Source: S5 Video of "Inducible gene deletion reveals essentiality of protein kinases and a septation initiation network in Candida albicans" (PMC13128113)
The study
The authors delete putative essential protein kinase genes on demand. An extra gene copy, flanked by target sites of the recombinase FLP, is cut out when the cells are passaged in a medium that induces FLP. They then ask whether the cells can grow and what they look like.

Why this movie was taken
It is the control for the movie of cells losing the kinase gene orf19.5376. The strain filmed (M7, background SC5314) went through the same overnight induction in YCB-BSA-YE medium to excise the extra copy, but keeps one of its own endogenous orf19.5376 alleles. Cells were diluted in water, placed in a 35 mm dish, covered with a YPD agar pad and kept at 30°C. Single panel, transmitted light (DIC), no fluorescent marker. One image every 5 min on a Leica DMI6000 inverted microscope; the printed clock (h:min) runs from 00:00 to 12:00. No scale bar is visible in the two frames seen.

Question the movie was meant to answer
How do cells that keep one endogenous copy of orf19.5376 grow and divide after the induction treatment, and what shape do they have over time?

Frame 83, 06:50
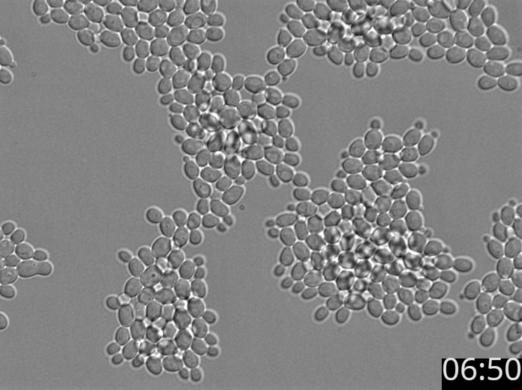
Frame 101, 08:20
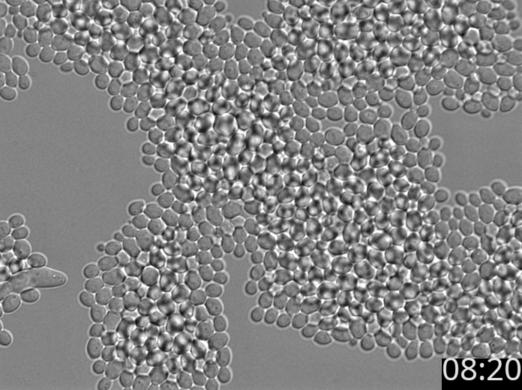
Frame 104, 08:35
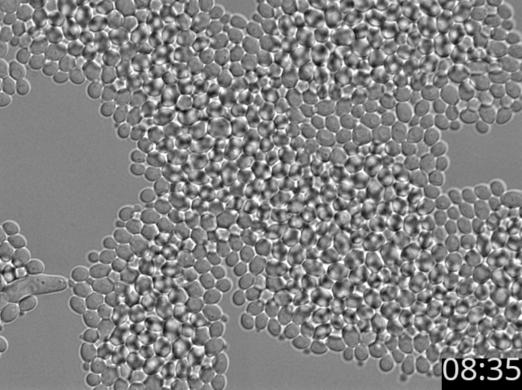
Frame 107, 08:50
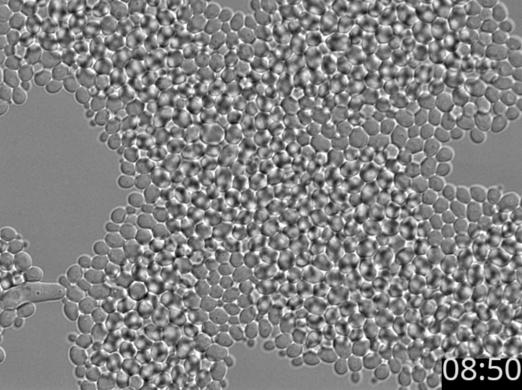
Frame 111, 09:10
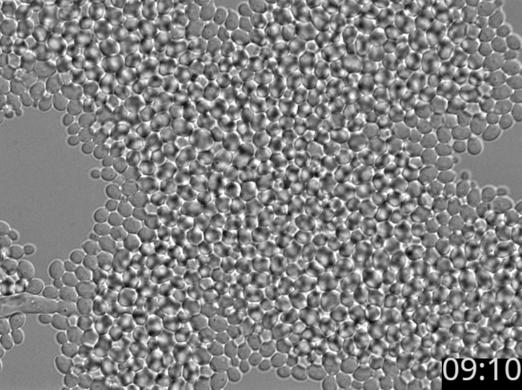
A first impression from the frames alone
One control cell makes a wide-necked, stop-and-go, septated filament like the kinase-loss phenotype. Seen: a broad projection is present by about 06:30. It tapers to roughly three cell lengths by 08:20 and barely extends until about 09:00. It then adds a new apical segment behind a waist with a cross-line (09:10-09:55), and probably a lateral bud at the waist (from about 10:00). All other traceable rim cells stay ovoid. Known: constrictions at septa mark pseudohyphae rather than true hyphae. Inference: a pause of about 90 minutes followed by apical re-budding suggests a cell-cycle or cytokinesis delay that was later overcome. Possible causes include loss of the remaining orf19.5376 allele by loss of heterozygosity, aneuploidy, or a kinase level near threshold. If the single allele is near-limiting, rare cells may reveal the null phenotype within the control.

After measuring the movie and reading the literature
One control yeast cell seems to skip division
In a control colony of oval budding yeast, one cell (a single case, not repeated in four other control movies) made a bud whose neck widened instead of pinching shut, grew on from the bud tip into a fat filament, and later added a segment across a proper waist; why it did so is untested.

What cannot be tested comes first. These movies have no nuclear, septum or septin marker, and the event is one cell. Its cause is therefore open, and 0 of 4 other control movies repeat it.

What is seen is clear. A budding yeast normally pins its bud behind a narrow neck and closes it. One oval cell at the rim of a small left-edge colony, itself a bud at about 05:25, buds at 06:20-06:30 from a broad base. At 07:00 it is a dumbbell with a neck of about 14 px between lobes of about 17 px. By 07:30 the neck is about 17-18 px against lobes of about 20 px. No line is seen there, though DIC could miss a faint septum. From about 07:45 the bud tip grows on with no new neck, making a tapering filament of more than three cell lengths. At 09:00-09:10 a new segment forms beyond a waist, with a clear line by 09:40-09:55.

The first reader's timing needs correcting. There are two slow phases, about 40 and 50 minutes, not one of 90, and in the second the tip meets the opposite colony. Growth starts are 75-85 minutes apart, against 50-55 in only two reference rounds. Sizes are single readings by eye; segmentation failed.

The link to kinase loss is not supported. In S3 all visible colonies filament, and in the lineage viewed closely the necks are pinched. Nulls change after 2-3 doublings and later die. Here one bud changes abruptly beside oval neighbours, and the next division has a waist and a line. A brief shortfall of kinase remains possible: it is the Elm1 homolog that organises septins, the event is in a heterozygote, and the other heterozygote movie, S9, has a mildly elongated lineage. Wild type S1 has an oversized, broad-necked cell, but that one appears to divide, so it is a weak argument against dosage.

The favoured reading, at about 55%, is a sporadic neck failure with one skipped division. The nearest paper opened, PMC3958355, describes such a sequence in fluconazole-treated cells, with markers and with necks kept. What is left as new is one untreated control cell with an effaced neck. The source paper says the controls grew as budding yeasts, and its stills of this movie stop at 7 h. S6 Fig C has one large cell, unremarked. Several other figures were not opened.

Counting such cells in many fields of wild type and heterozygote, with nuclear and septin markers, would decide whether allele dosage matters.

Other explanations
1. A rare dip of kinase activity below threshold with a single allele (about 25%). Tests needed: rate in wild type against heterozygote, kinase level; neither possible here. For: orf19.5376 is the Elm1 homolog and controls septins, so a bad neck is an expected fault; the full event is in a heterozygote (1 of 2 orf19.5376 heterozygote movies, 0 of 1 wild-type movie), and S9, the other, has an elongated lineage. Against: null necks stay visibly pinched in the one lineage viewed closely; authors show and state that heterozygotes are normal, though one large oval cell is present in S6 Fig C.
2. Aneuploidy or other chance mutation (about 9%). Not testable; the progeny are buried.
3. Loss of the last allele (about 4%). Needs genotyping. Against: nulls change after 2-3 doublings on leftover protein, whereas one bud changes abruptly here and the next division has a waist and a line.
4. Ordinary filament induction by crowding (about 5%). Against: neighbours stay oval, and the start is a dumbbell.
5. Overlap of two cells or imaging artefact (about 2%). Against: one continuous in-focus outline through more than 40 frames.

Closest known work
Nearest opened: PMC3958355 (passages). Fluconazole-treated C. albicans fail mother-daughter cytokinesis and form trimeras with shared cytoplasm and one granddaughter that later separates. Same: order of events. Different: drug, markers, two necks kept. Left as new: one untreated control cell whose neck widens away, in DIC only.
PMC13128113 (source, opened in passages): loss of orf19.5376 gives pseudohyphae without normal septa. Same: elongation and a neck fault. Different: pinched necks, whole population, lethal.
Abstract only, not opened: PMC5797091 (Int1 and Sep7 septin keep ploidy in C. albicans), PMC3343086 (Dma proteins bring Elm1 to the S. cerevisiae neck), PMC5995815 (C. albicans Cdc15 essential for mitotic exit and cytokinesis).

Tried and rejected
Automatic segmentation: merged touching cells, failed. Arrival from off-field or overlap: rejected, the cell is seen budding in place. Copy of the null bud: not matched, null necks start narrow (one lineage). A 90-min pause: not confirmed. A second full case in four control movies: not found. S1 oversized cell as a full parallel: rejected, it appears to be walled off from its mother by about frame 82. Six literature searches found no report of this sequence in untreated control cells; title and abstract search cannot rule one out.

